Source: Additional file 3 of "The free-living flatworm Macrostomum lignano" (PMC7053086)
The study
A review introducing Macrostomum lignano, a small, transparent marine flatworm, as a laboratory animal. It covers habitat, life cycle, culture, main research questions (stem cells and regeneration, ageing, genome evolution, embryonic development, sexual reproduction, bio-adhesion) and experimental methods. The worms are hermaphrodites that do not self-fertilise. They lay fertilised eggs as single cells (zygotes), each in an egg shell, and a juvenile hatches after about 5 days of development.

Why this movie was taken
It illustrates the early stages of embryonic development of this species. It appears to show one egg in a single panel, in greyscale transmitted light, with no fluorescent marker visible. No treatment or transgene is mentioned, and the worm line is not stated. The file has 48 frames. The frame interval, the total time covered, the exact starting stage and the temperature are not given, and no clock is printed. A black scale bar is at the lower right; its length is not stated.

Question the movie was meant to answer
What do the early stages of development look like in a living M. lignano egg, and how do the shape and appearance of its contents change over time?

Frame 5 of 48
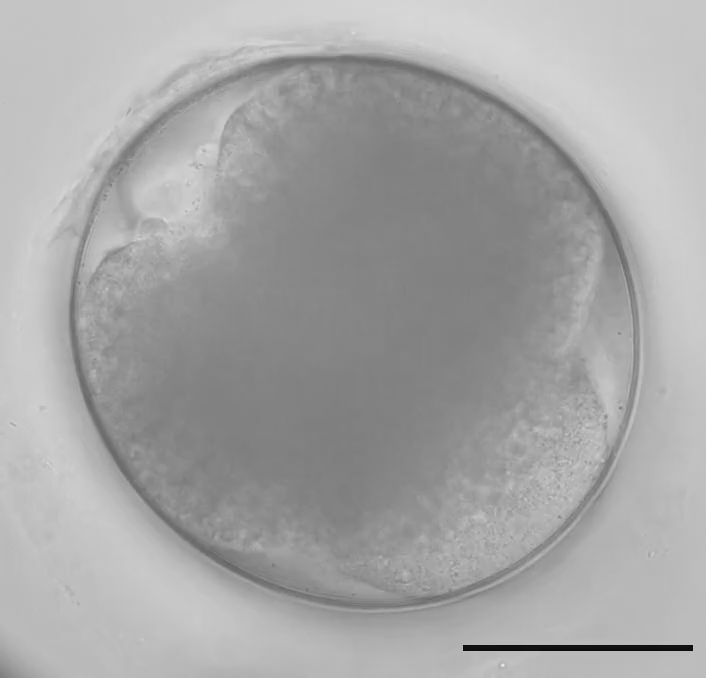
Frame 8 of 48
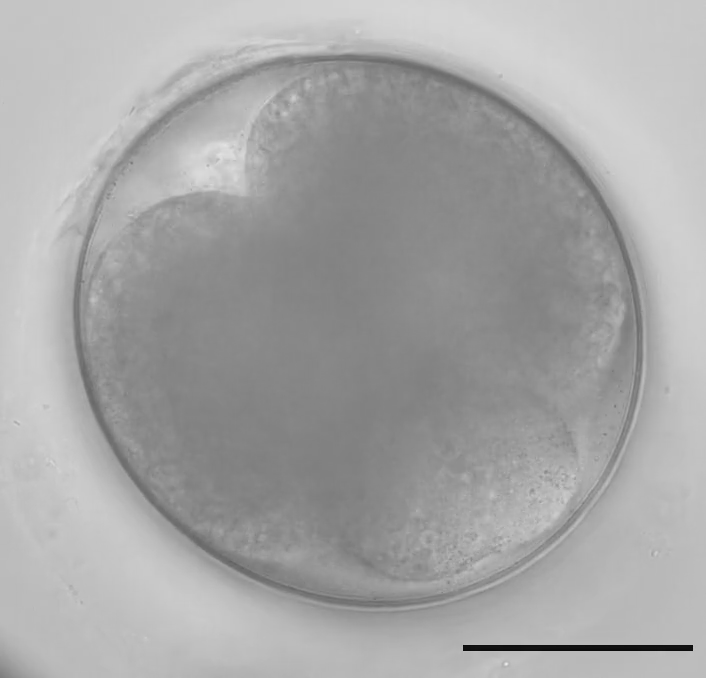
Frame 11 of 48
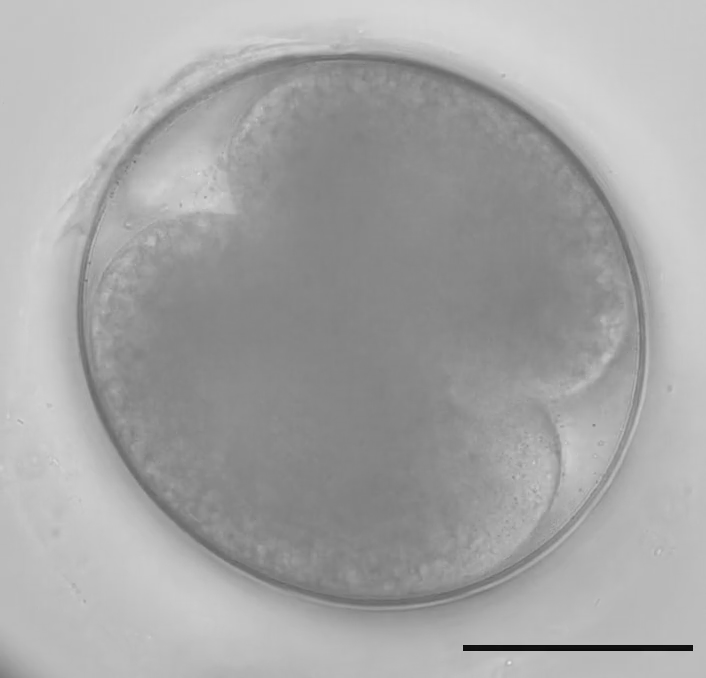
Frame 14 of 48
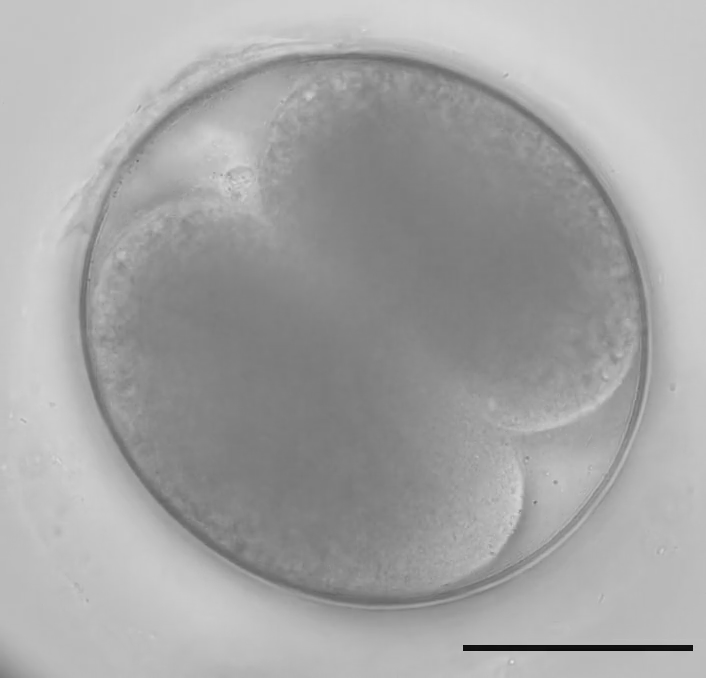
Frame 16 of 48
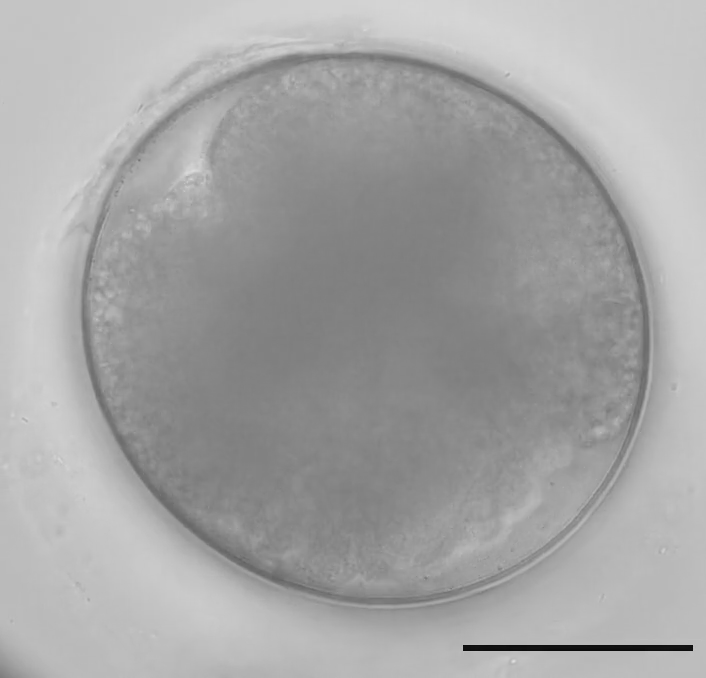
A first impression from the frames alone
The cleft geometry conflicts with an animal pole at the first cleft. Seen: the first cleavage opens clefts on nearly opposite sides (frames 5-14). The next clefts open in the two daughters about a quarter turn away (frame 22 in the smaller daughter, frames 31-34 in the larger), giving a four-part cross in the image plane. The first cleft stays in place through frame 26, which argues against simple rotation about the viewing axis. Known: in spiral cleavage the first two planes both contain the animal-vegetal axis. Inference: if the sphere in the first cleft marked the animal pole, the second plane should run through that pole and not cut across the axis. The embryo may instead be seen roughly along its animal-vegetal axis, with the sphere displaced and the granular lobe closer to the equator than to the vegetal pole. Otherwise the blastomeres shifted or tilted between divisions, or the second division is unusual. This undermines the 'vegetal' label used in the notes and weakens the polar-lobe analogy.

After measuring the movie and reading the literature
Flatworm four-cell cross hints at pole-on view
In the single flatworm egg filmed, the second divisions opened across the first to give a four-part cross, which ordinary spiral cleavage shows when seen roughly down its main axis, so the small sphere in the first cleft cannot be assumed to mark the egg's top pole.

One embryo was filmed in one focal plane, so the animal-vegetal axis cannot be tested here. What can be tested is the cross, and it is there: four clefts are detected together in 3 of the 6 frames 22-27 (24, 25, 27). At frame 24 they lie at 57, 149, 214 and 319 degrees.

Two details of the first report need correcting. The larger-looking daughter (projected area ratio 1.2-1.3) notches by frame 24, two frames after its sister, and not at frames 31-34; the notch fades and deepens again just before third cleavage. And only the first cleft stays put. The opposite one drifts from about 338 degrees in frame 12 to 314 in frame 22.

Inside the embryo the evidence is uneven. In the smaller daughter the new wall is seen edge-on in frame 24 (z about 5, as strong as the first wall in frames 12-14), and two pale zones, possibly spindle poles, straddle the future cleft from frame 16. In the larger daughter neither sign appears (z below 1; no clear pair). So the second plane is shown edge-on in 1 of 2 daughters, and a tilted or tetrahedral arrangement remains a serious rival.

In spiral cleavage the first two divisions run from pole to pole and leave four cells around the axis. The simplest inference is a view roughly or obliquely down that axis, with the sphere, clear only in frames 13-14, not marking the pole. Blebs are known in Macrostomum cleavage, and a polar body 90 degrees from the pole is reported in an entoproct. What the sphere is remains untested. The caution about a 'vegetal' label is fair, but that label is from the reader's notes, not the paper.

The argument that a stationary cleft rules out rotation holds only for turning about the viewing axis. Rim texture falls to null between frames 14 and 15 (0.16; null maximum 0.17) with a steady shell (0.96), and the sphere is lost then; yet similar falls accompany ordinary reshaping. Cap and first cleft keep similar positions in frames 15-18. A roll is possible but less likely.

The source text and all five figures give no geometry. The flatworm review already describes quartet spiral cleavage in Macrostomum. What remains is one embryo's angles and timing, and a warning about orientation.

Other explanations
1. Oblique view with tilted or tetrahedrally placed blastomeres (laeotropic second division). For: everything listed against the main reading, especially the missing wall in the larger daughter; macrostomids are described as dividing laeotropically here. Against: cleft gaps close to right angles (65-105 deg). About 0.23; grades into the main reading.

2. Out-of-plane roll: the sphere did mark the pole and the embryo tipped about 90 deg around the line perpendicular to the first plane. For: such a roll leaves the first plane edge-on, so a stationary first cleft does not exclude it; rim texture falls to null at frames 14-15 and the sphere then disappears. Against: similar drops accompany ordinary reshaping (4-5, 24-25, 33-37); the granular cap and bright cleft material stay at similar azimuths in frames 15-18. Not directly measurable in one plane. If it happened, it was probably over by frame 16, when the smaller daughter's pale pair is in plane. About 0.16.

3. Genuinely unusual second division across the animal-vegetal axis. No positive evidence. About 0.05.

4. Imaging artefact (drift, splice, focus jump). Against: drift corrected, shell texture stable, clefts visible by eye. About 0.01.

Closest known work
Nearest: PMC3379954 (opened), flatworm embryology review. Same: Macrostomum quartet spiral cleavage, polar bodies at the animal pole and later incorporated, blebbing in cleavage, CD usually slightly larger, laeotropic second division. Left as new: only this embryo's cleft angles and timing, and a caution on orientation.
- PMC6588950 (opened), Maritigrella: meridional divisions, four cells around the axis, slight asynchrony with a three-cell stage. Differs: polyclad; CD most likely divides first, whereas here the smaller-looking cell clefts first (identity of cells unproved).
- PMC3348079 (opened), Loxosomella: a polar body about 90 deg from the pole at two cells. Differs: entoproct.
- PMC6371448 (opened): egg size about 100 um and timing only.
- PMC4929743 (opened): nothing on Macrostomum cleavage returned.
The source's refs 7 and 26 on M. lignano embryos were not found in the searches and were not read.

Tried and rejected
- My earlier statement that both early planes appear edge-on in frame 24 is withdrawn: the wall is seen in 1 of 2 daughters (call 31A).
- My earlier use of 303-332 deg as the opposite cleft for frames 5-14 is withdrawn: in frames 5-8 that peak is the granular lobe.
- My earlier statement that the larger daughter's notch relaxes over frames 25-30 is narrowed: still detected in 25 and 27.
- Splice test by frame differences: peaks match reshaping.
- In-plane rotation by rim texture: quiet intervals 27-30 show 0 deg shift at r 0.42-0.52, but intervals at the null level give no usable shift; sector correlations are mostly below the sector null of 0.47.
- Pale zones in frames 33-36 as evidence for quartet geometry: only some cells show them.
- Direct roll measurement: impossible in one focal plane.

